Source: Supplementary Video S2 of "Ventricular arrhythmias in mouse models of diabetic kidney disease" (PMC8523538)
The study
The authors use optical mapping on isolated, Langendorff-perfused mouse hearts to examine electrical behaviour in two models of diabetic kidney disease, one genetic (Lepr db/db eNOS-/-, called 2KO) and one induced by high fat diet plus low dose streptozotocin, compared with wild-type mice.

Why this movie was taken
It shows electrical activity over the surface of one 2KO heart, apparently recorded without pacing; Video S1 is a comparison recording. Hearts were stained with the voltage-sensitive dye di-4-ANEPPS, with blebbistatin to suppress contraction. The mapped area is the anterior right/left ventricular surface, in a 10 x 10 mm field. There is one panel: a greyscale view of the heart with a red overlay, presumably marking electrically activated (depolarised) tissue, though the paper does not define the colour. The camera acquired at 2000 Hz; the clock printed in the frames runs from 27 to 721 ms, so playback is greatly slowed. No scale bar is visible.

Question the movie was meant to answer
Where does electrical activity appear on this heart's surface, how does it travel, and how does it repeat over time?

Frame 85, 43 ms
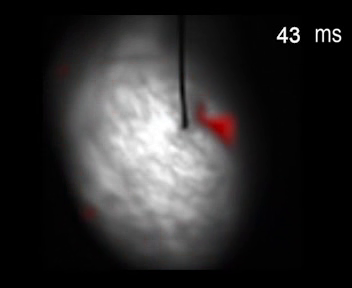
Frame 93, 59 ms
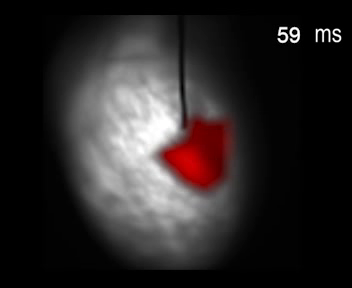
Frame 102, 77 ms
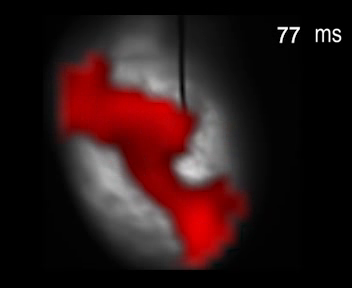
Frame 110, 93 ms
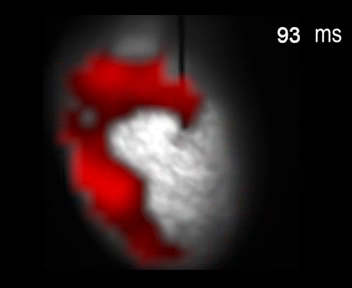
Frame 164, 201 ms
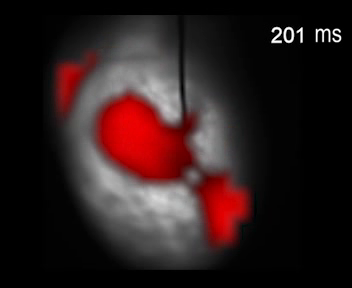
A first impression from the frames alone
Strict two-beat alternation that differs by region while the beat interval stays fixed. Seen in frames: the kymograph across the lower left flank shows ten activations at a nearly constant interval (about 65 ms), alternating stronger and weaker without a slip. Phase-matched beats differ in form: 263 ms against 329 ms, and 205 ms (central and lower-left regions parted) against 403 ms (still linked). Earlier notes found the left basal flank stronger when the lower left flank is weaker. Established: spatially discordant alternans steepens repolarisation gradients and promotes block. Inference: this is discordant alternans locked to a stable tachycardia. It changes the strength and path of each wave but not its timing, so the timekeeper seems insensitive to the alternation on this surface.

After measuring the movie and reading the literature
Regular tachycardia hides a regional every-other-beat alternation
In one heart from a mouse model of diabetic kidney disease, a fast regular rhythm alternates beat by beat, stronger in some regions while weaker in others, and the wave's arrival time also alternates by a few milliseconds over about half the mapped surface, for a cause this movie cannot show.

The movie shows one spontaneous ventricular tachycardia in one 2KO heart, about ten beats. What cannot be tested comes first: there are no raw voltage traces, no calcium signal, no other surface and no second episode, so cause and source stay open.

The alternation itself is real. The recording resembles itself far better two beats apart than one or three. Of 1,919 sampled display pixels, 85% alternate on every beat. At one phase of the wave, 224 pixels are stronger on even beats and 272 on odd. Frame sampling alone would give 0.2% alternation; the movie gives 17%. The wild-type sinus movie gives 1.4% by the same estimator that gives 17.6% here.

The fixed interval is only partly right. The mean is 65.3 ms, and the lower right keeps to it closely, but the right flank alternates 66.5 and 64.3 ms. Arrival time alternates by more than 1 ms in 54.5% of pixels.

In the right flank, the wave takes 8.0-8.6 ms to cross on five of five odd beats and 10.9-12.1 ms on four of four even beats. Timing alternation grows from about -0.3 ms where the wave emerges to about +2 ms in the latest bin, in both halves of the run. At other threshold levels the bin medians agree, but the pixelwise correlation is much weaker.

Several results speak against a neat story. The emergence edge is only nearly even. A second early area, at the viewer's-left basal edge, alternates by 3.5 ms from its first pixels. Slow beats in the flank had more time to recover locally than fast ones, the reverse of a simple recovery rule, although shorter intervals at the edge did precede slower beats. I therefore withdraw a regular source with purely downstream alternation, and leave restitution as a candidate. Reentry, a deep or focal source, and two alternating exits all remain possible.

The reader's link to repolarisation is untested. The legend calls red raw fluorescence, yet in sinus rhythm each pixel is red for about 6 ms, against a 61 ms action potential in Figure 5. The legend and printed clock also differ by a factor of two.

The paper cites the movie only as one spontaneous tachycardia; no figure I opened plots it and I found no mention of alternans. The nearest paper opened shows alternating action potentials and conduction times in engineered mouse tachycardia (PMC9054908). What remains is a well-measured spontaneous example with an out-of-phase map, in one heart.

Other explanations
1. Reentry including this surface (about 40%). For: activation runs from about 167 to 220 ms in the folded cycle and late tissue borders early tissue; right flank to top band 45.6/43.0 ms while top band to next right flank is 20.6-21.7 ms on 9 of 9 beats. Against: red almost vanishes between waves; timing residuals do not carry over (r=-0.40, n=9).
2. Focal or intramural source, or exit from depth (about 45%). For: emergence edge nearly regular. Against: it still alternates weakly; only one surface was recorded.
3. Two exits, fusion or 2:1 Purkinje participation (about 25%; can coexist with 1 or 2). For: two separate early areas, the left one alternating -3.5 ms from its first pixels, and an extra early hump in the centre. Against: same right-flank emergence on both parities; graded delay there.
4. Display scaling, sampling or compression (under 3%). Against: opposite signs together and the aliasing control.
5. Motion alternans despite blebbistatin (about 7%). The background image is static, so it cannot be excluded; it can alter amplitude and, through threshold, apparent timing. Bin medians at three relative levels argue against a pure threshold effect.
6. Mains pickup (under 2%): 65.3 ms is not a simple fraction or multiple of a 50 or 60 Hz period (inference).

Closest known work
Nearest opened: PMC9054908 (passages). Mouse hearts with feedback-made reentrant VT; APD50, APD70 and conduction time alternate between odd and even beats. Same: two-beat alternation, conduction included, in mouse VT. Left as new: a spontaneous unpaced episode, in a 2KO heart, mapped with opposite phase in different regions. Only passages were read, so I cannot say that paper lacks such a map.
PMC8887927 (passages): patient VT with QRS alternans at unchanged mean cycle length, with AV dissociation, explained by His-Purkinje fusion. Same: form alternates, mean rate holds. Differs: ECG and catheter data.
PMC3390356 (passages): paced guinea-pig hearts and monolayers with discordant alternans.
PMC4887808 (passages): paced mouse hearts to 50 ms, APD alternans and small CV alternans (0.0008 to 0.0031 m/s), much smaller than the roughly 36-40% delay change here.
PMC10193878 (passages): atrial tachycardia with cycle-length alternans.
PMC5655020, PMC4701900, PMC4430457: search openings only, not opened.

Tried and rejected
- Aliasing of 65.3 ms on a 2 ms clock: rejected.
- Frame-wise scaling: rejected.
- 'Interval fixed everywhere': rejected.
- My own first claim of a regular source with alternation only downstream: withdrawn, because the left basal edge alternates from its first pixels and the emergence edge is only nearly even.
- Simple restitution as the mechanism: downgraded after the recovery test.
- Red duration as APD: rejected.
- Fixed-brightness onset: confounded by amplitude; replaced by fraction of peak.
- Jitter carry-over round a circuit: 9 beats, uninformative.
- Native pixel spacing from block edges: gave about 25 px, not trusted; decimated sampling used instead.
- Site 'top band R2': mixed beat identities at 30 and 50% levels; 'top band R' also unstable at 30%, so its values are from 50% (70% agrees).
- Top-edge patches as a slip of the VT: rejected, parity is not reset.

